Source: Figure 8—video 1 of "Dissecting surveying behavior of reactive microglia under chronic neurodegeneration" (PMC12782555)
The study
The authors film acute cerebral cortical slices from prion-infected and non-infected mice to study how microglia move and interact with neurons during chronic neurodegeneration.

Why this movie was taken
It is part of a test of the purinergic receptor P2Y6. The slice is from a Cx3cr1/EGFP mouse infected with the SSLOW prion strain, at the early clinical stage, and was treated with 2 μM of the P2Y6 antagonist MRS-2578. EGFP (green) marks myeloid cells, including microglia. Hoechst (blue) stains nuclei; the caption describes these as neuronal nuclei. Red dashed circles, added by the authors, indicate neuronal somas. Single panel, with no untreated control alongside. Z-stacks (10 planes, about 2 µm steps, 10X objective) were taken every 5 min for 3 h. Scale bar 50 µm. The file appears to be a screen recording: the player bar and its clock show playback time, not experiment time.

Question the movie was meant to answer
With P2Y6 inhibited, how much do the EGFP-positive cells move, and how are they positioned relative to neuronal somas over time?

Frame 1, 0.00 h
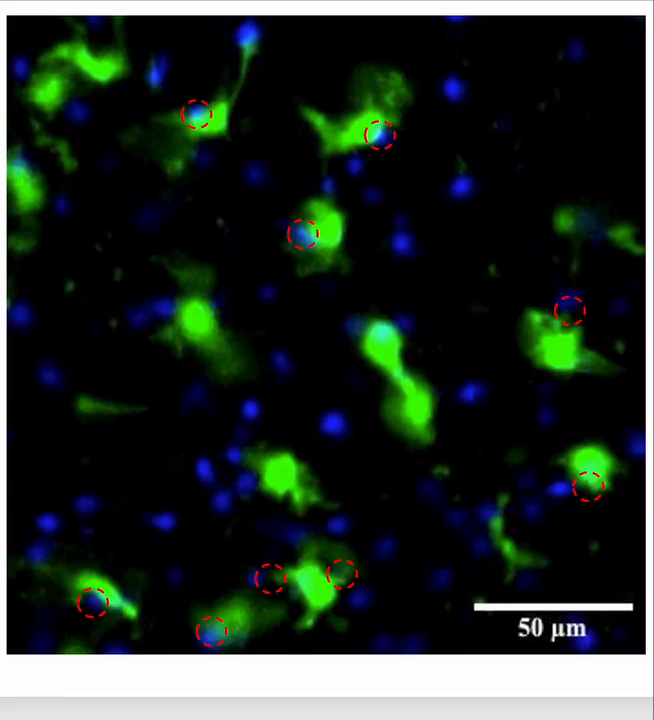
Microglia, the brain's resident macrophages, share this cortex with neurons under prion attack. In healthy cortex their cell bodies stay largely in place while fine, branched processes sample the surroundings. Stressed or damaged neurons can release nucleotides, and extracellular UDP acts on microglial P2Y6, a Gq-coupled receptor linked in other work to calcium signalling, actin remodelling and phagocytosis. With MRS-2578 blocking P2Y6, the experiment asks whether reactive microglia still move between neurons and hold onto their somas.

The EGFP-positive cells already look reactive: most have swollen bodies with a few blunt arms or broad, faint veils, rather than a radial arbor, although this low-magnification imaging could miss the thinnest processes. Most of the nine circled neuronal somas touch or partly overlap EGFP-positive cytoplasm, and some nuclei sit in a hollow at a cell's edge, as if partly cupped. That fits microglia wrapping around neurons, but in tissue this thick some overlap could simply be cells lying at different depths. Near the centre, two EGFP-rich bodies are joined by a narrow bridge, either two cells in contact or one stretched cell. A single frame cannot show motility, and without an untreated slice these contacts cannot be credited to the drug.

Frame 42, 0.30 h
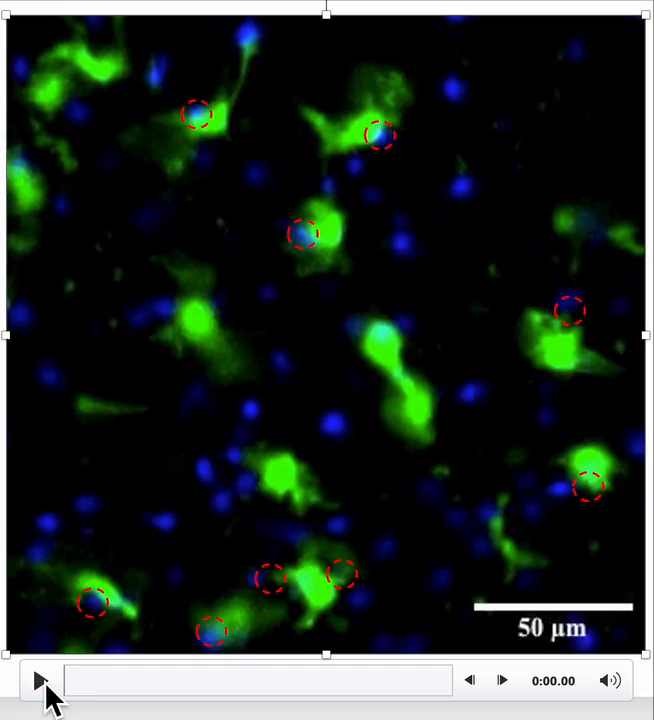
The microglia have not yet been followed through any biological time: the player still reads 0:00.00 and playback has not begun, so this is the same opening moment rather than 0.30 h later. Every EGFP-positive body, arm and faint veil, and every Hoechst-stained nucleus, keeps exactly the same outline and place. Living slices would hardly do that, because even microglia whose bodies stay put usually reshape their edges within minutes.

This stillness therefore says nothing about P2Y6 blockade and must not be read as MRS-2578 arresting the cells. The contacts with circled neuronal somas also remain a single snapshot, with no information yet on how long they last. Once the recording runs, the useful distinction will be between microglia that travel from soma to soma and those that stay beside one neuron while only their margins and processes remodel.

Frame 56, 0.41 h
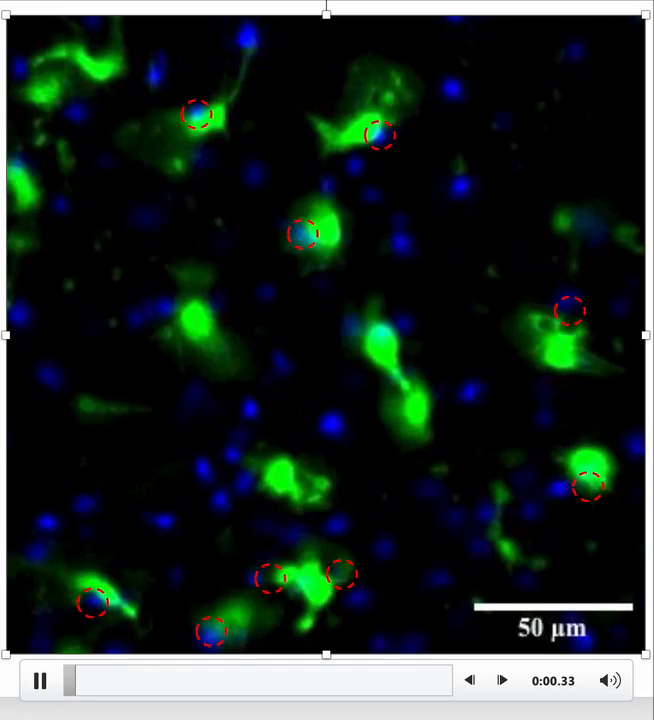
The microglia are remodelling their margins while their bodies stay anchored, so P2Y6 blockade has not frozen their cytoskeleton. Playback has now started, and this change probably spans one or a few 5-min steps; the hour label is not experiment time.

The microglion between two circled somas pushes a thick, EGFP-rich arm to the edge of one of them while keeping its cytoplasm against the other. Its neighbour above replaces a ragged fringe with a lobe curled around dark gaps, and the cell below the circled soma near the slice's far side opens similar loops. Actin-driven ruffles or cup-like folds could produce these shapes, but no engulfed cargo is visible. Broad veils also spread from two upper cells, and the bridge joining the central pair thins without clearly breaking.

Hoechst-stained nuclei hardly shift, so slice drift cannot explain these local changes. The circled contacts largely persist, though whether the antagonist alters them needs an untreated comparison.

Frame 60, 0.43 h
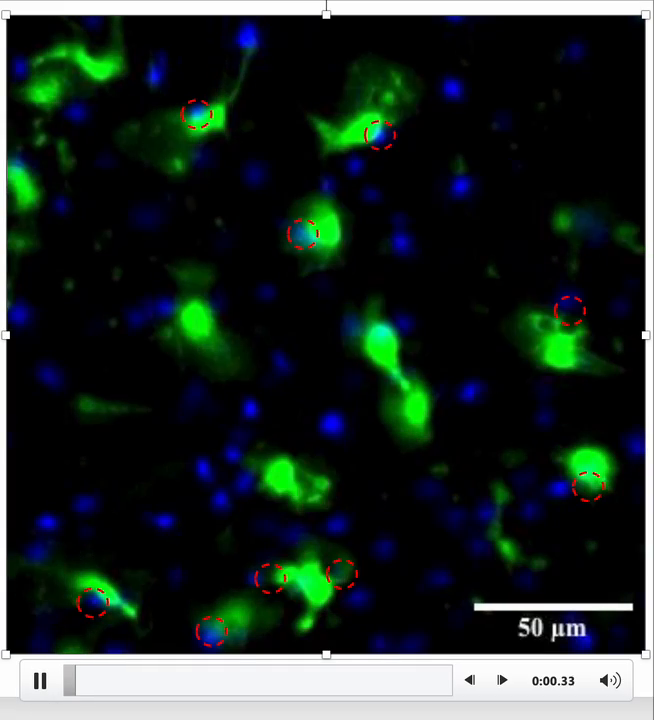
The microglia show no new behaviour here: the player still reads 0:00.33, and every EGFP-positive arm, loop and veil matches the previous view, so the recording is almost certainly holding the same time point. Even the thin bridge between the central pair and the faint, elongated EGFP-positive profile near the lower circled cell, the structures most likely to change within 5 min, keep their shape.

The unchanged contacts with circled neuronal somas therefore add nothing to how long those contacts last, and the stillness is not a pause in motility caused by MRS-2578. The evidence so far remains a single interval of margin remodelling around anchored bodies. Whether the new arm and curled lobes persist, retract or close around something can only be judged once the next time point appears.

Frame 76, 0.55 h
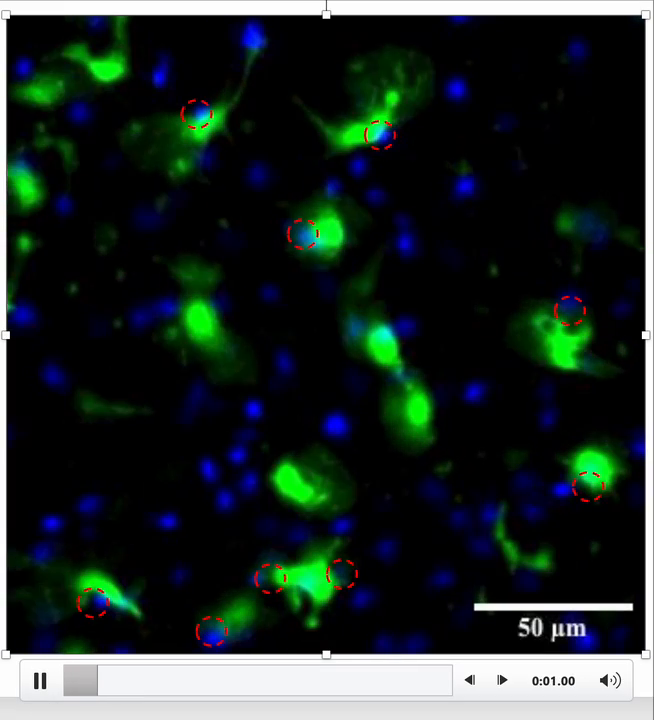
The microglia keep redeploying their margins with P2Y6 blocked, and one begins to leave its neuron. The player advances two steps, and its progress bar fits about 36 time points in 3 h, so this interval is probably 10 min and the earlier change was a single 5-min step.

The dim cell over the bottom circled soma draws its rear off that nucleus toward the two-soma pair, so its overlap falls by more than half. The cell above the two-soma microglion unrolls its curled lobe into a broad, thin veil, which favours a transient, probably actin-driven ruffle over a closing phagocytic cup. The two-soma cell advances cytoplasm over one circled soma, then partly withdraws it while sending a new projection from its other side, as in probing. In the central pair, the upper cell throws out a veil away from its partner as the bridge fades, and the small branched cell lengthens one arm.

Most other circled contacts persist. Nuclei drift together by about 1 µm, too little to explain the bottom cell's shift.

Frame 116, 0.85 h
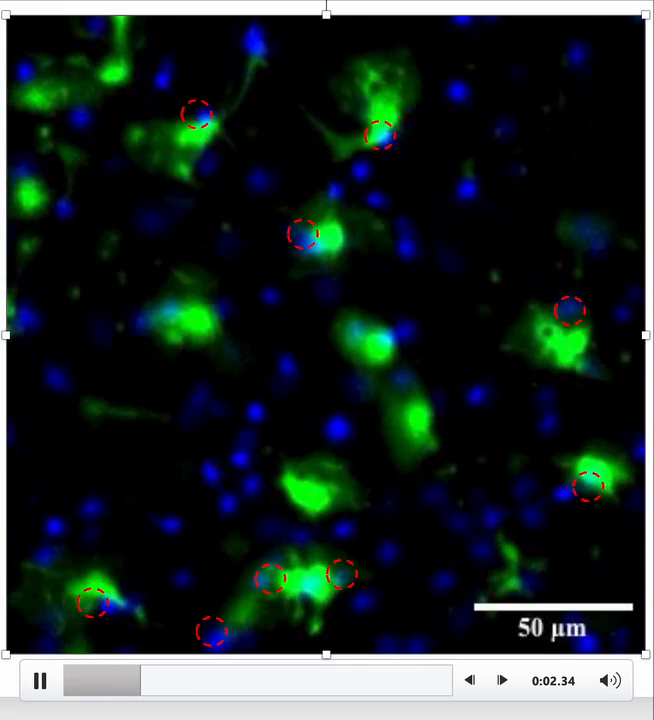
With P2Y6 blocked, a microglion leaves one neuron for another over about 20 min by the player's four steps. The cell over the bottom circled soma elongates toward the two-soma pair and pulls its rear off the soma, which is bare of EGFP within about 10 min. Its front meets the left-hand soma of the pair, where EGFP cover roughly doubles, although the resident microglion also overlaps there.

The uncircled cell left of the central pair withdraws its upper and lower veils and spreads sideways over neighbouring nuclei, probably a new contact, though projection through depth could add overlap. In the central pair, the upper cell pulls in its long veil and rounds up while the bridge dissolves; faint EGFP still spans the gap, so contact may continue out of focus.

The upper microglion shifts its EGFP-rich cytoplasm from a side arm into its veil, yet keeps its base at the circled soma. The middle circled cell spreads a thin fan, then partly loses it, without letting go. Motility and retained contact thus both occur under the antagonist, but no untreated slice is shown. Nuclei drift about 1 µm.

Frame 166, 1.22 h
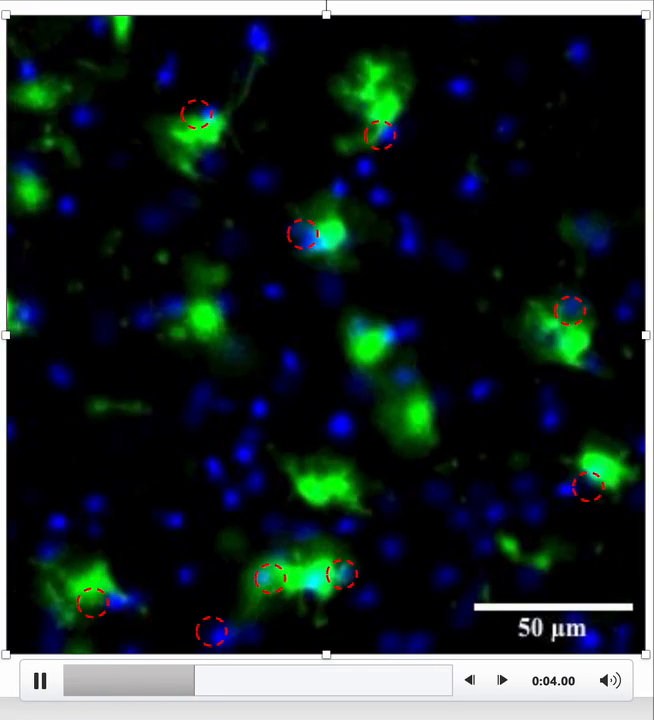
With P2Y6 blocked, one microglion is moving its whole body between neurons, over about 25 min by the player's clock. The cell from the bottom circled soma draws up its tapering rear, by roughly 7 µm, and gathers its cytoplasm against the left-hand soma of the pair, while the resident microglion stays between the two somas. The uncircled cell left of centre withdraws from the nuclei it had spread over and sends a lobe upward, so that suspected new contact, if real, was transient.

The upper veiled cell retracts its side arm to a stub while its veil gathers into EGFP-rich lobes, yet its base remains at the soma. The cell facing the far-side circled soma loses its small round gap, opens a wider one and extends thin cytoplasm along that soma's flanks, possibly partial wrapping, without visible engulfment. Faint EGFP still spans the central pair.

Rear retraction together with advance at the front is what a crawling cell would show, probably driven by actin turnover and changing adhesion, whereas the other cells mostly move their margins.

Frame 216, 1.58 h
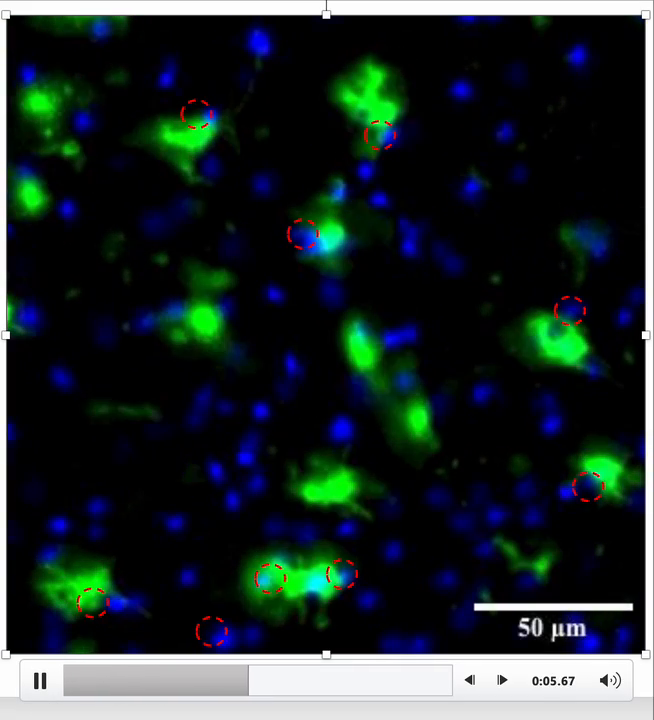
With P2Y6 blocked, the migrating microglion finishes its move within about 25 min by the player's clock. The cell from the bottom soma pulls in the last of its tail and spreads around the left-hand soma of the pair, so it and the resident cell now form one two-lobed EGFP mass; close contact and fusion cannot be told apart here.

The cell facing the far-side circled soma withdraws the cytoplasm it had laid along that soma's flank, so the suspected wrapping was transient. It first compacts, then in the last 10-15 min opens a round, dark hollow several micrometres wide beside the soma. This could be a cup, a large vacuole, a curled ruffle or cytoplasm around an unlabelled object; no cargo is seen entering.

The middle circled cell keeps its soma and sends a short projection onto a neighbouring nucleus, though depth overlap could mimic contact. The cell at the upper-left soma slides a few micrometres farther from its original place and loses most of its long, thin process. In the central pair, the upper cell elongates toward its partner and the EGFP strand between them strengthens. The normal rate of such movement is unknown here.

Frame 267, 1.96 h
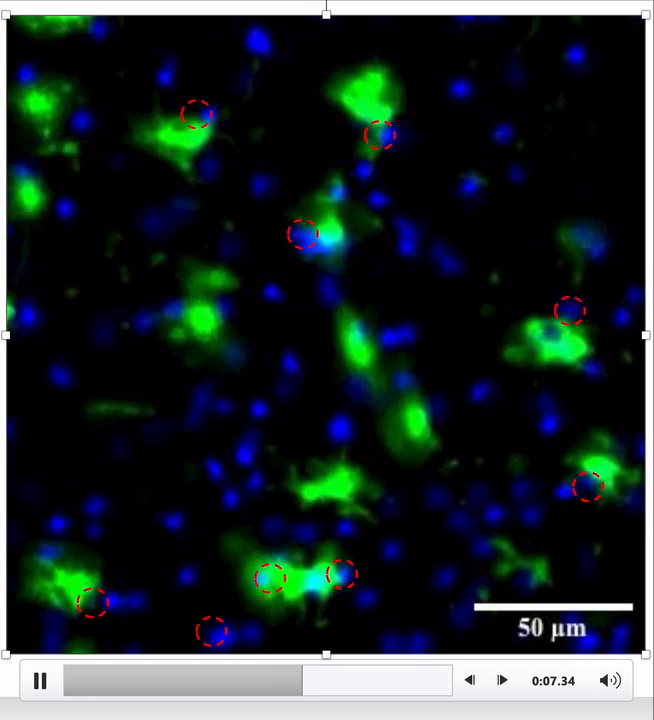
With P2Y6 blocked, the microglia still reshape quickly and some loosen their soma contacts over about 25 min by the player's clock. The hollow in the cell facing the far-side circled soma stays open for about 10 min, then partly fills and reopens smaller, as the cell pushes a new lobe out from its opposite flank. This instability fits a flexing fold or reversible cup better than a settled phagosome. Hoechst signal over the hollow is no stronger than the diffuse haze across this cell, and Hoechst brightens throughout the slice, so a nucleus inside is not shown.

The lower-left corner cell draws its cytoplasm off its circled soma and shifts toward a nucleus on its other side, farther than slice drift explains, so its contact is loosening. The middle circled cell keeps its edge at the soma but moves more EGFP-rich cytoplasm up over a neighbouring nucleus. The two-lobed mass covers the pair of somas while spreading a faint veil outward. The upper veiled cell merges its lobes into a smoother mass, its base still at the soma. In the central pair, the strand thins again, so this link fluctuates.

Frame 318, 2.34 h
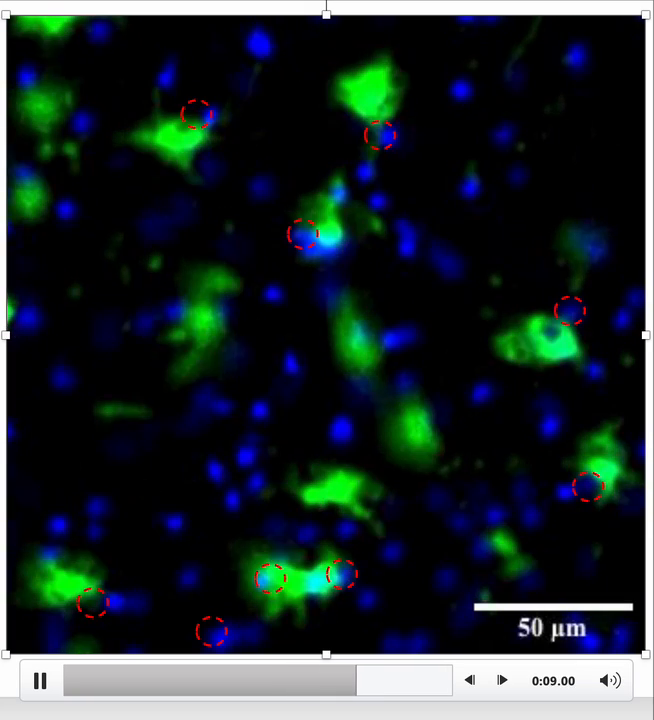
With P2Y6 blocked, more microglia pull back from their circled somas over about 25 min by the player's clock. The upper veiled cell draws its mass away, leaving only faint EGFP at the soma, so even this long-held contact is weakening. The cell at the upper-left soma also retreats, its bright edge moving from about 2 to 3.5 µm from the centre of that nucleus, as it sends a thin process past the soma toward another nucleus. The middle circled cell continues to shift cytoplasm onto its second nucleus.

The hollow in the cell facing the far-side soma grows shallow, then deepens again, so it is repeatedly remodelled. Its opposite flank pulls back from a nearby nucleus and its lobe opens into gaps. Hoechst signal over the hollow still matches the diffuse signal over the cell, giving no evidence for an enclosed nucleus.

The small branched cell near the scale bar collapses its arms within about 10 min, then briefly re-extends. The uncircled cell left of the central pair pushes a lobe downward, late in the interval. The central pair dims and blurs, perhaps through focus drift, so its link cannot be judged.

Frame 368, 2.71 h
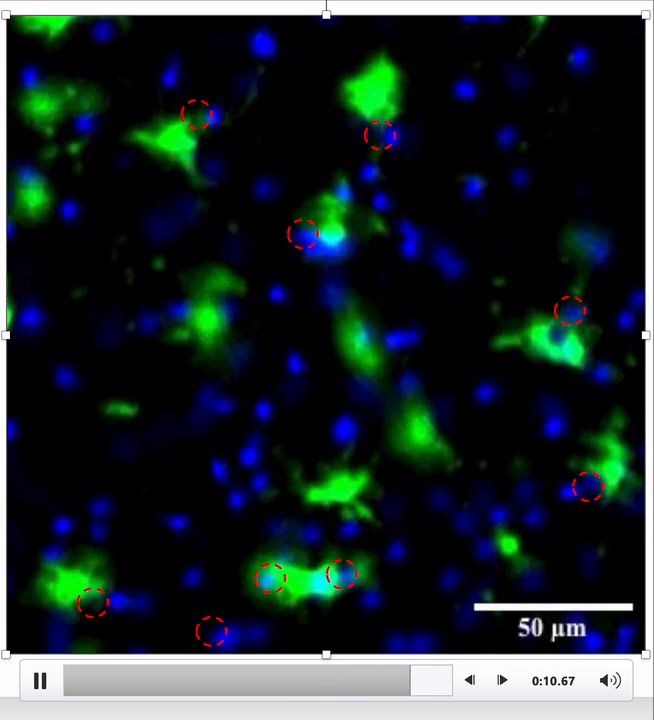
With P2Y6 blocked, the microglia mainly pull in broad lobes and compact over about 25 min by the player's clock, while still extending narrow arms. The cell facing the far-side soma collapses its gapped lobe into one thin arm in the last 10-15 min. Its hollow persists, but the EGFP rim thins on the side toward the circled soma, leaving a notch open to it. Hoechst signal there is only as strong as over the rest of the cell, so the notch may receive an unlabelled structure, possibly the neuron's own cytoplasm, rather than a nucleus.

The small branched cell near the scale bar rounds into a compact, EGFP-rich body, and the uncircled cell left of the central pair withdraws its downward lobe. The lower central cell instead draws out a tapered process. The two-lobed mass loses its lower fringe but keeps both somas, spreading a faint veil around one. The upper cell remains compact and largely off its soma, and the upper-left cell now touches its nucleus only through faint EGFP. Protrusion, probably actin-driven, continues, with no whole-cell travel between somas in this interval.

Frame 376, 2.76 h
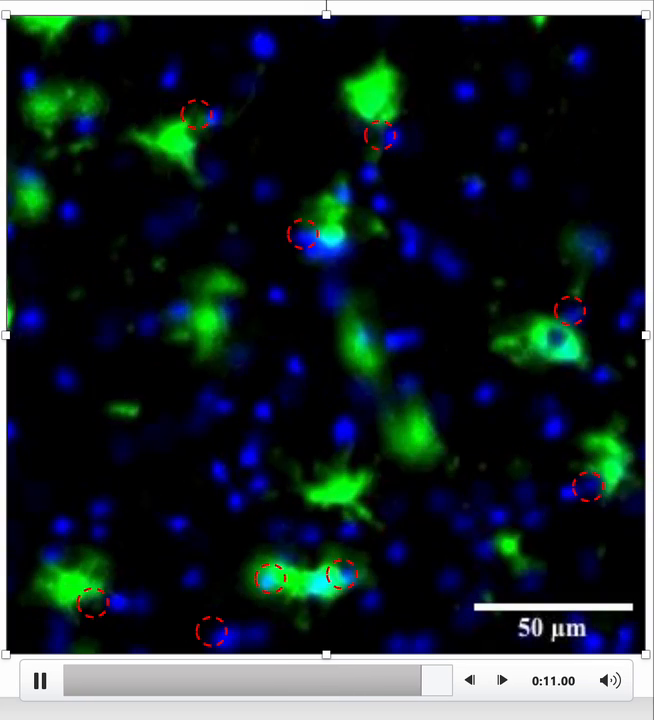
With P2Y6 blocked, the microglia still switch between retracting and spreading within what is probably a single 5-min step. The cell facing the far-side soma re-expands the thin arm it had just formed into a broad veil with gaps, and its EGFP rim closes again around a wide hollow. The notch was therefore transient. A closed ring in a projected or low-resolution view cannot separate engulfment from cytoplasm curved around something at another depth, and the Hoechst signal inside, close to that of the surrounding cell, does not show a nucleus.

Elsewhere, the lower central cell draws in its tapered process and becomes blunter, while the compact small cell near the scale bar sends out a short fan, so its rounding was not lasting shutdown. The lower-left corner cell rearranges its upper fringe into a curved lobe. Such reversals suggest rapid actin turnover, while bodies and most remaining circled contacts stay put and the upper cell remains largely off its soma.

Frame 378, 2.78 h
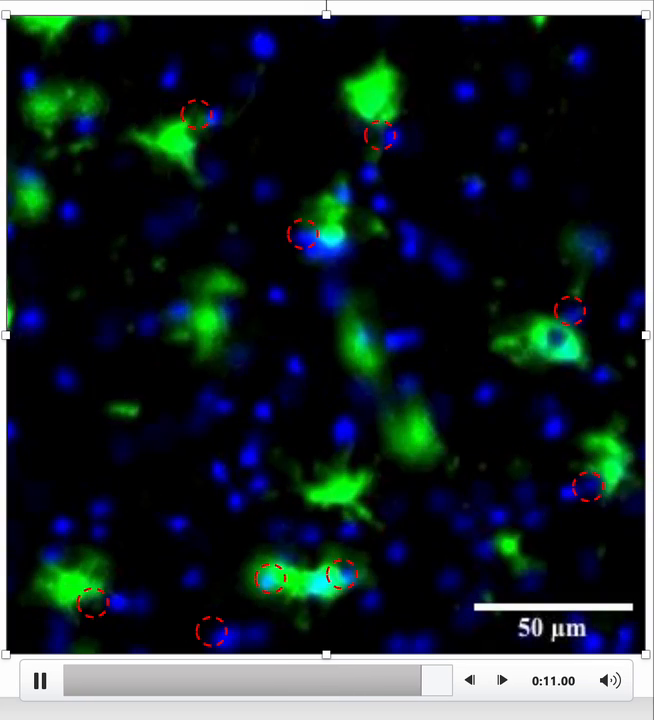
The microglia show nothing new here, because the player still reads 0:11.00 and the recording is holding the same time point. The structures that have been changing fastest, the gapped veil and EGFP-rich ring of the cell facing the far-side soma, the short fan of the small cell near the scale bar and the lower-left corner cell's curled upper lobe, all keep their exact outlines, as do the Hoechst-stained nuclei.

This stillness is not a pause in motility under MRS-2578, and it adds no time to the contacts with circled neuronal somas. It also cannot show whether the re-closed ring is stable or about to open again, nor what, if anything, the hollow holds.

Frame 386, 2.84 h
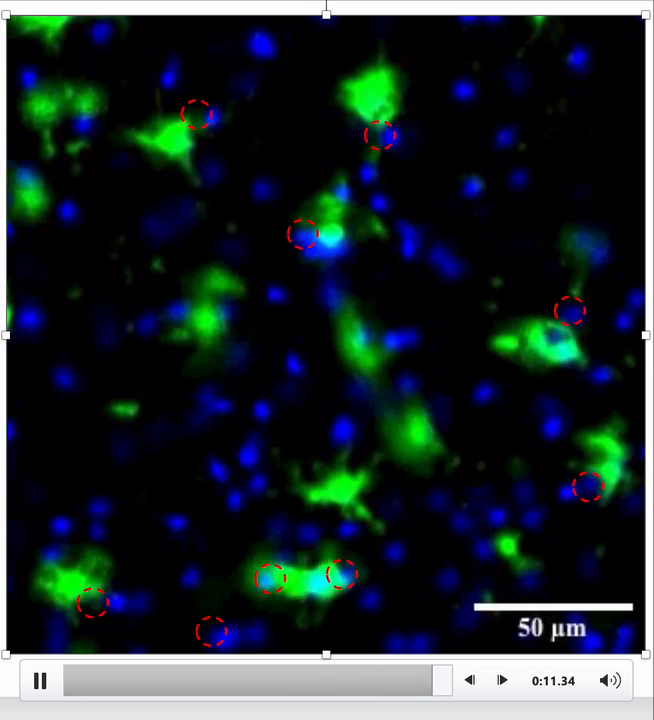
With P2Y6 blocked, the microglia continue remodelling at their edges during what is probably one 5-min step, without changing which circled somas they hold. The cell facing the far-side soma gathers EGFP-rich cytoplasm into a compact lobe at the tip of its gapped veil, filling part of it. Cytoplasm flowing into the veil, or the veil folding and thickening, could explain this.

Its hollow becomes somewhat smaller and flatter, with a rim still closed toward the circled soma. A cell tightening around an object would look like this, but so would a change in overlap or focus. Hoechst is no brighter inside than over the cell generally, so a nucleus there is not shown, and one step is too little to indicate digestion.

The lower-left corner cell reshapes its upper lobe while only faint cytoplasm reaches toward its soma. Beyond the upper-left soma one thin process fades and another, toward a different nucleus, reappears, by movement or by changing focus. The upper cell remains largely off its soma. Nuclei shift by only about 0.5 µm, so drift does not account for the new lobe.

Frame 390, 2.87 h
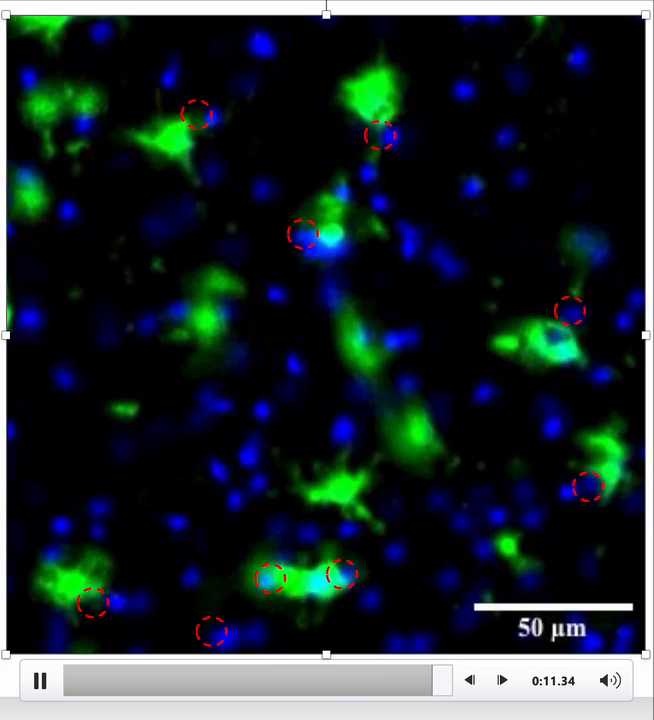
The microglia show no new behaviour here: the player still reads 0:11.34, so the recording is holding the same time point, about 2.8 h into the experiment. The EGFP-rich lobe, the gapped veil and the flattened hollow of the cell facing the far-side soma keep their outlines, as do the corner cell's upper lobe and the Hoechst-stained nuclei.

This is neither a pause caused by MRS-2578 nor extra contact time with the circled somas, and whether the hollow goes on tightening stays open. The held view does show that a second, dim EGFP-positive cell reaches toward the far-side soma from the opposite side with a thin stalk. Two microglia may therefore be sampling one neuron, although the stalk could pass at another depth.

